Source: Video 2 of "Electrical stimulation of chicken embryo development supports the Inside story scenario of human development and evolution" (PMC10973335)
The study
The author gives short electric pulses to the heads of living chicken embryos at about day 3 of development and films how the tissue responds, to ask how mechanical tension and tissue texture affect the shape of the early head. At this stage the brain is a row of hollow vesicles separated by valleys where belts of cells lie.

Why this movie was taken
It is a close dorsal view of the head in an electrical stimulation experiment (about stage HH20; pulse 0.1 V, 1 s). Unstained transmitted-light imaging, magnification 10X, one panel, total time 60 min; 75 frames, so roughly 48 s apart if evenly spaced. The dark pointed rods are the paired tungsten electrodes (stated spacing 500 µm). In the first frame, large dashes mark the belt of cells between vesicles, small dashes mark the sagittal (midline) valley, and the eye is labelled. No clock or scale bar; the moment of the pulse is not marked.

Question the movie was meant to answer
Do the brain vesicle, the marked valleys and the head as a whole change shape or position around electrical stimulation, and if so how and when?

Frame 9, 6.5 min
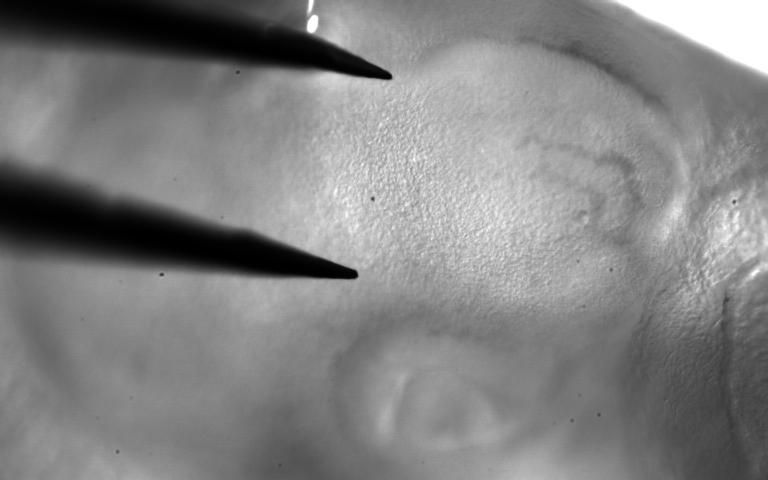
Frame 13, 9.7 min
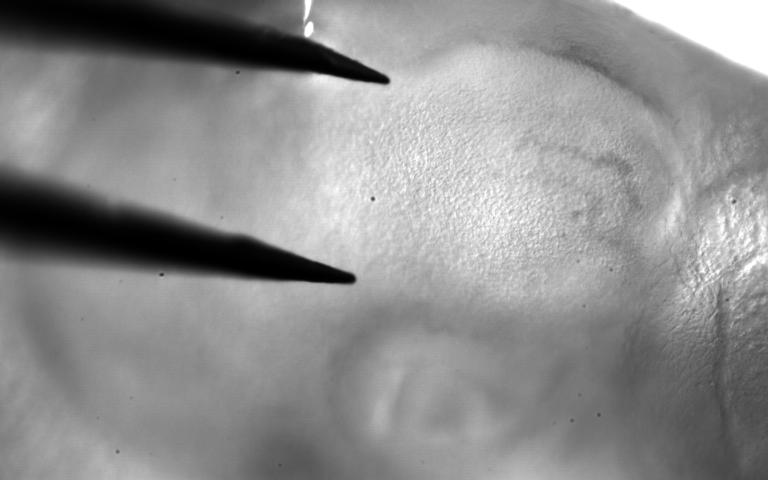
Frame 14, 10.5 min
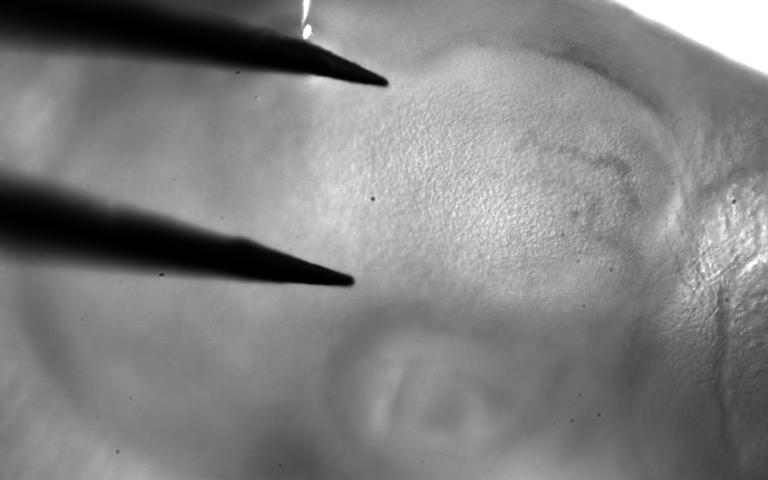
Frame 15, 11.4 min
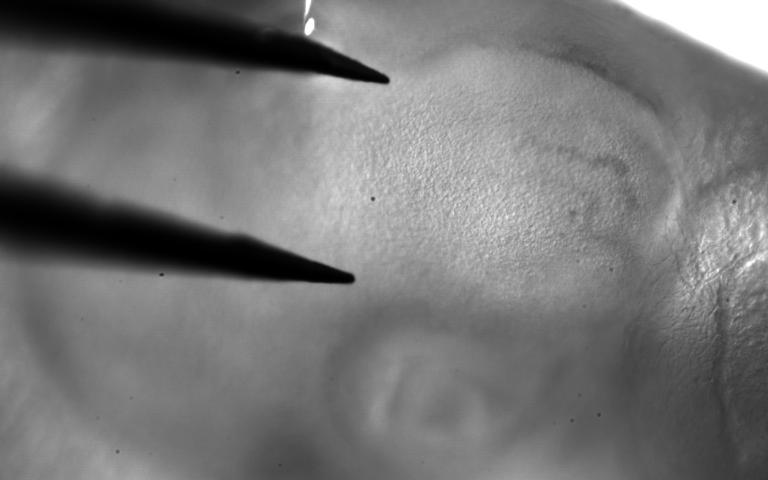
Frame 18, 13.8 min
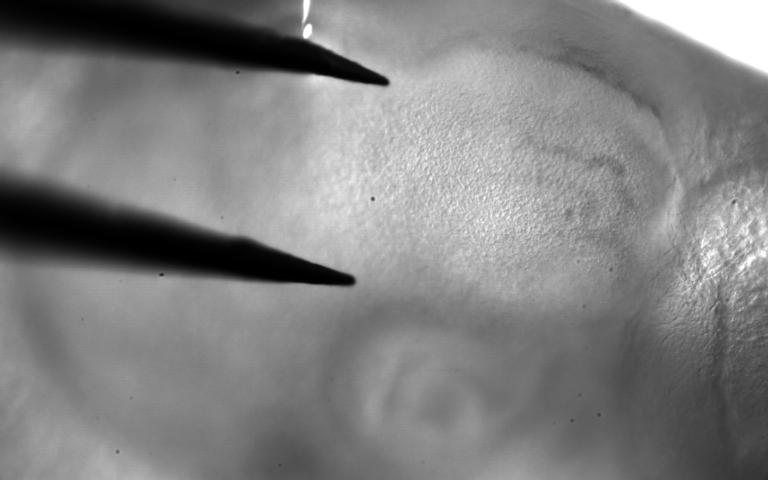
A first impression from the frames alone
The vesicle surface shrinks in two directions before the head turns fastest, and nearly stops shrinking while the turn continues. Seen (tracked in the notes): from 4.9 to 26.8 min, surface patches close up by about 10% along the vesicle and 15% across it, and by nearly 20% in both directions near the belt. During this time the tissue only creeps at 4-5 µm per step. The fastest travel, about 12 µm per step near 34 min, comes later. After about 35 min the spacing barely changes although movement goes on. Established: rigid tilt of a nearly flat patch foreshortens it along one axis only. Inference: two mechanical phases, first wall shortening or loss of lumen pressure, then rotation of a vesicle that holds its new size. Shrinkage without puckering, graded from the belt, suggests a distributed response and not one centred on the electrode tips. The curved surface makes the percentages approximate.

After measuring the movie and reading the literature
Brain vesicle shrinks first, then head moves fastest
In one electrically pulsed chick embryo, the surface over a brain vesicle shrank in both directions, fastest some 10 to 17 minutes before the tissue travelled backwards fastest, but the two overlapped, and the paper already describes brain and belt contraction as slightly offset in time.

When a chick brain vesicle is pulsed, its surface draws together and the head swings backwards. The question was whether shrinking comes first and has nearly stopped while the turn continues.

It has not nearly stopped. During fastest travel, frames 34-44, the surface still lost about 1.4% of its area per minute, roughly two thirds of its peak rate; both then slowed. The order is right in this embryo: area loss peaked at frames 13-27, travel at frames 34-44. These are overlapping processes with different peaks.

Shrinking is real. Following about 500 surface points from frame 7 (frames 1-6 are copies), spacing over the vesicle fell to 0.84 along and 0.79 across by frame 34. Known shrinkage in synthetic movies was read back correctly, anterior landmarks agreed within about 2% to frame 44, less well later, and the electrode gap did not change. Coarser tracking gives about two thirds to three quarters of this, so the size is uncertain.

Tilt alone cannot produce it in the belt half or middle. A rigid flat patch seen from a new angle keeps its length along the tilt axis, but there both principal lengths shortened, by both trackers. The far third alone could be tilt. The gradient from the belt need not be graded contraction: shortening across the vesicle is similar everywhere, and only shortening along it changes, as on a dome rolling backwards. That model explains 87% of the ratio's variance, but places the apex implausibly at the belt, and an anterior landmark shortened where a pure roll would hold it. Graded contraction stays open.

Other movies limit the claim. A lead appears in 2 of 5 measured: this one and Video 12, where bleeding without a pulse reduced area about 5% before rotation. At 0.3 V (Video 18) the two ran together. Without a pulse (Video 19) rotation was, if anything, earlier. In the tracked part of Video 3, area rose. Among three pulsed movies the lead is in one. Contraction, pressure loss and handling cannot be separated: no frame is known to precede the pulse, and pressure was not measured.

The paper holds the core. Its Fig. 4B and 4C show a centripetal map and one converging on the belt with posterior movement, and the legend says the two contractions are slightly offset in time. It gives a deformation rate of 0.02 per minute, and its Discussion puts shrinkage first. Added here are a time course, an argument against pure tilt and a correction of the claimed pause. Interest is modest. Volume imaging with pressure recorded would decide the cause.

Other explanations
1. Rigid tilt only: excluded as sole cause for belt half and middle in this embryo; not excluded for the far third.
2. Tracking or focus artefact: for it, fine texture no longer matches frame 7 by frames 20-26; texture frequency near the belt falls instead of rising (0.178 to 0.140 by frame 44) and rises elsewhere; coarse tracking gives about two thirds to three quarters of the strain. Against it, synthetic and backward tests and landmarks. The coarse tracker had no synthetic test. No landmark lies in the belt half, so its size is least certain. Below 10% for the existence of shrinkage.
3. Magnification change: electrode gap constant; below 3%.
4. Contraction really graded from the belt: the ratio below 1 there and the weak dome fit leave this open; about 35%.
5. Electrode contact or handling, not the pulse: tips move about 7-8 px between frames 7 and 13, and Video 19 moves without a pulse; cannot be excluded.
6. Ectoderm only, not brain wall: the dark vessel-like line moves with the texture anteriorly, but depth is unresolved.

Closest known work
PMC10973335 (opened; source and nearest): same movie, shrinkage, belt contraction, retrograde turn, time offset. Left as new: a time course for one embryo, an argument against tilt alone, and the finding that shrinkage continues during fastest travel.
PMC9674774 (opened, passages): same author; distance between tracked points near the presumptive nose shortens, then relaxes sharply; no head turn in the passages read.
PMC7618324 (opened, passages): chick hindbrain expansion and thinning inhibited by intubation from about HH11 over 20 h; supports pressure as a driver, but earlier and slower.
Fleury and Murukutla 2019 seen only as a reference.

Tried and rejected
Against my reading: Video 19, no pulse, rotation if anything earlier (at frame 9, 1.0 of 3.9 degrees but 1.2 of 10% area loss). Video 18, 0.3 V, no lead (at frame 10 both about 63% done), and area kept falling after rotation levelled off. Video 3, frames 29-46, area rose 8% while the image turned 10 degrees; refocusing or out-of-plane motion may explain this but was not tested. Dome fit apex implausible; anterior landmark shortened along the vesicle.
Failed or limited: first electrode and dust tracking used wrong start points, redone. Direct matching to frame 7 failed from about frames 20-26. Texture frequency as a cell-size gauge disagreed between regions. First script on other movies printed nothing, rerun. Left out because of jumps: first two transitions of Video 18, first three frames of Video 12 and those after 24. Rotation direction in profile movies was not checked independently; the paper's legends call Videos 12, 18 and 19 retrograde. Video 4 and the dilation movies were not opened.

